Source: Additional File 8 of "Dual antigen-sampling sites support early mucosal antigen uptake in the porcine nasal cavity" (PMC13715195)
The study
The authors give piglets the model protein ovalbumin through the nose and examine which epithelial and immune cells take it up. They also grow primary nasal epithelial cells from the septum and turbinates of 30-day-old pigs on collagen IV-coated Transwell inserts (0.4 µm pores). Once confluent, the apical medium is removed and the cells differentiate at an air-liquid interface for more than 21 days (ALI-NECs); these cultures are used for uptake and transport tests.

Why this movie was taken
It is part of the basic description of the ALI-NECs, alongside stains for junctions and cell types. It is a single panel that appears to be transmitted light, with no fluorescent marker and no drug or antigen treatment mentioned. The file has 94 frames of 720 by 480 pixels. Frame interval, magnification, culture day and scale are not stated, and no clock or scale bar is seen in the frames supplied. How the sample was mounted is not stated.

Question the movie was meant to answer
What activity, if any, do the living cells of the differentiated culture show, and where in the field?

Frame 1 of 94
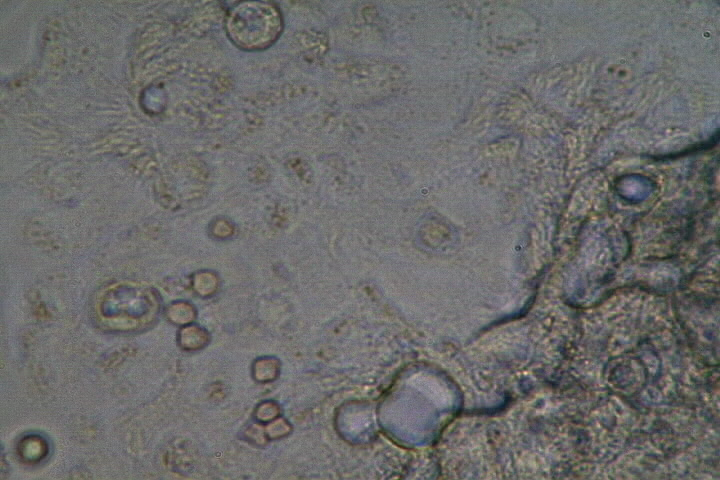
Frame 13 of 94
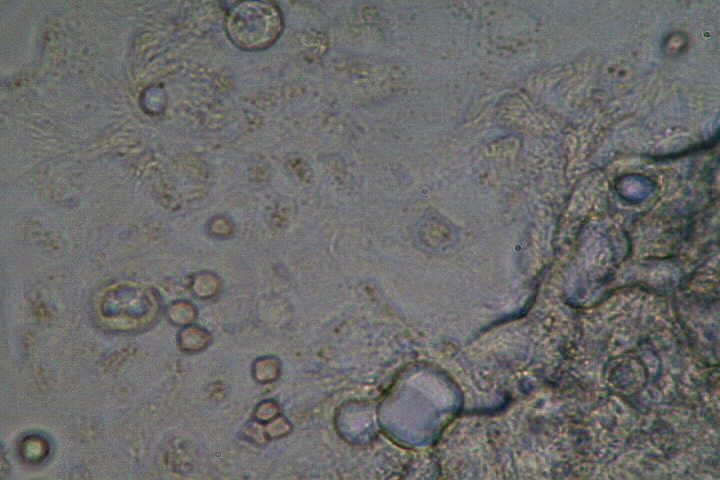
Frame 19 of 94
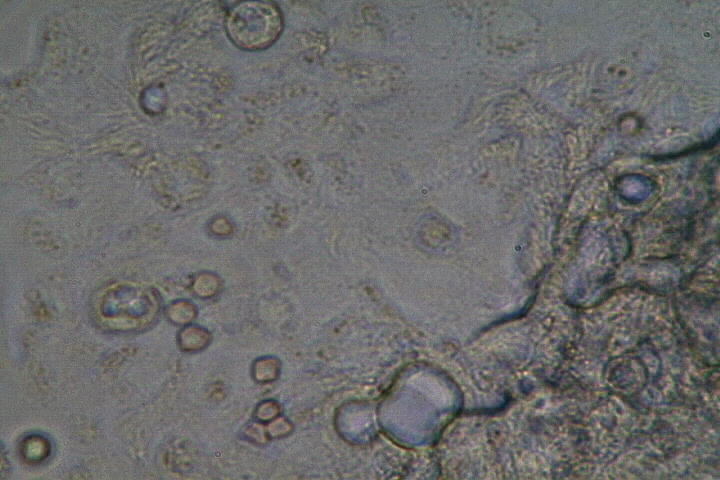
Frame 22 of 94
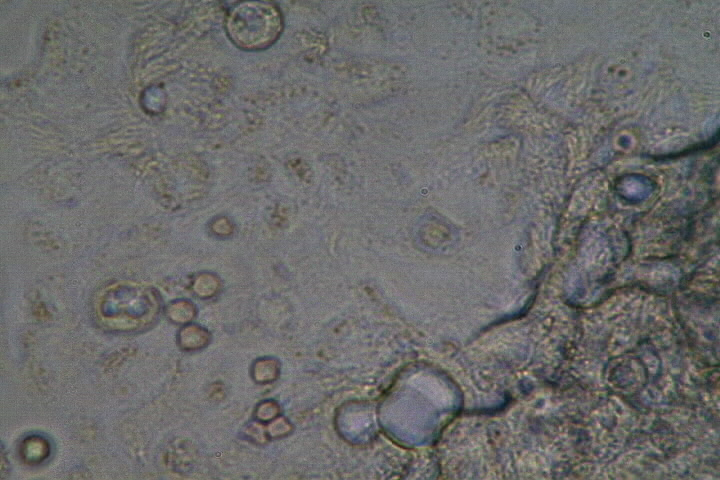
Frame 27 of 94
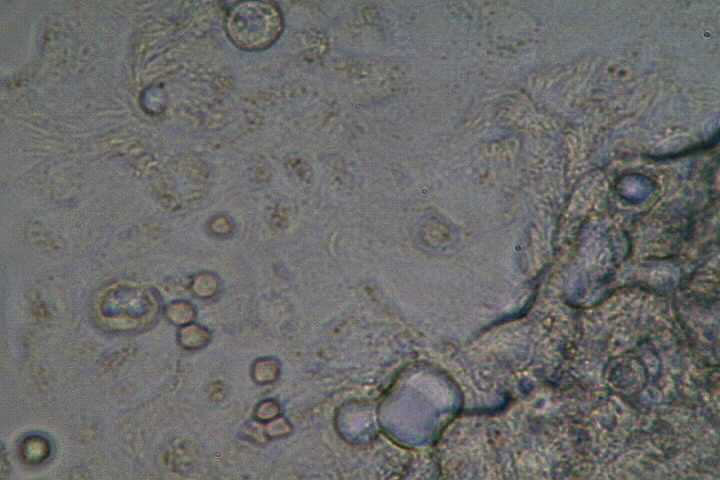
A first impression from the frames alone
A drifting body speeds up over the tufts, heads inward to the tissue, then brakes and leaves focus. Seen: the small round body drifts in, roughly doubles its step per frame while over the striated tufts (about frames 13-19), then slows sharply at the margin (19-24) as its centre inverts in contrast and blurs. Established: cilia drive the fastest flow near their tips. Inference: the speeding, braking and depth change fit a local ciliary current that converges on the tissue edge and turns there. A recirculating current of this kind could bring particles to the epithelium as well as clear them, which matters for antigen sampling. There is one tracer and no control, so convection, settling or uneven frame timing could also explain it.

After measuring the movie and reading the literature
Drifting speck speeds past cilia, crosses the tissue
One small speck drifting near cultured pig nose cells moves about three times faster as it passes over a beating patch of cilia, then slows at the tissue edge and creeps on across the tissue, out of focus, instead of turning back; what drives it is untested.

What drives the body is untested: there is one tracer, no ciliary arrest, no scale and no clock, and the one test of the ciliary link that could be run did not reach significance.

Nasal cilia move fluid, and a loose body passing them is a crude flow probe. Here one small round body enters at the top right and drifts toward the ciliated fringe of a folded piece of cultured pig epithelium. After removal of the still background it moves at about 6.7 px/frame in open fluid, about 20 over the fringe (frames 14-18), and 3.2 by frames 20-24. The first reader's speeding and braking are real for this body, and nearer threefold than twofold. Its centre turns from bright to dark around frame 20, which fits a change of depth.

One part of the claim is wrong, and it matters. The body does not vanish at the margin. It crosses it as a blurred disc and goes on inward to the last frame, at about 3-4 px/frame. At 17 of 17 sampled points of this later track the signal is at least 30 times that before it arrived. It does not turn back, so a current turning at the edge is not supported; nor is capture.

Could the peak be a timing fault? No frames are duplicated. Cilia elsewhere change no more per frame at 14-18 than in frames 4-12, and less than over two frames. A large gap is unlikely.

Is the peak ciliary? Its fast steps lie where the fringe is beating. But along the whole path speed follows local activity only weakly (Spearman 0.43, p = 0.08), and the same path placed at random matches as well in 22% of trials. A second body, cut by the frame edge, makes steps of 13-17 px where no beating is evident. Bodies on the left hardly move, but may be stuck. I still favour ordinary near-cilia flow, at about 65%, with bulk or unsteady flow the main rival.

The paper uses the movie only to show ciliated cells, and its culture figure plots no flow. Faster beads nearer nasal cilia are already measured with calibration (PMC5510807), and particle-gathering ciliary currents are described in squid (PMC9632347). What is left is one body crossing the edge inward, which cannot establish a pattern. Many beads at several depths, with and without ciliary arrest, would settle it.

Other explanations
1. Bulk or unsteady flow, or sheet-scale flow, with depth-dependent speed (about 25%). For: 4-7 px/frame before the tufts; weak match of speed to local activity; the second body speeds up in a corner without evident beating. Against: 5 of 5 left-hand bodies show no jump at frames 14-18, although they may be stuck.
2. Closed current that converges on the edge and turns there (about 5%). For: braking and focus change. Against: the one body crosses the margin and goes on for about 70 frames with no return; a loop larger than the field or longer than the film is not excluded.
3. Uneven frame intervals (about 3%). For: doubled images in frames 13-17. Against: ciliary change per frame at 14-18 is normal and below that of two-frame gaps.
4. Self-propelled body (about 2%). No specific evidence for it; round shape and no reversal speak against.
5. Capture by the epithelium within the film (under 1%). Against: it keeps moving at about 3 px/frame.

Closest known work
Nearest: PMC5510807 (passages opened), beads beside human nasal brushings. Same: beads are faster nearer the cilia (0-254 um/s; 195 beads). Differs: calibrated, human, straight paths selected, only 4% with a vertical component over 25% of the horizontal. Left as new: one body in a pig culture crossing the edge inward.
PMC12779159 (passages opened): simulated ciliary patches with swirls and vertical mixing, some upper-layer particles reaching the bottom surface; simulation only.
PMC9632347 (passages opened): squid light organ, recirculating ciliary currents and a stagnation zone enriching bacteria-sized particles; this is the first reader's mechanism in another animal, not seen here.
PMC12030231 (opened by keyword): porcine airway ALI clearance model; returned passages gave no comparable trajectory.
PMC5510810 (not opened, abstract only): companion flow model.

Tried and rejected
Correlation-based ciliary clock: the still region also correlated and fell over time (about 0.49 to 0.20), so it was inflated by slow change; replaced by a frame-difference measure with still regions subtracted, same conclusion. Speed against local ciliary activity: not significant. Second body as a repeat: cut by the frame edge, and its fast steps are away from evident beating. Tile spectra: no clear beat frequency. First tracker: misled after frame 24 by a background holding the body; replaced. Loose-body registration failed once on an argument, rerun. Micrometre speeds: no scale or clock.

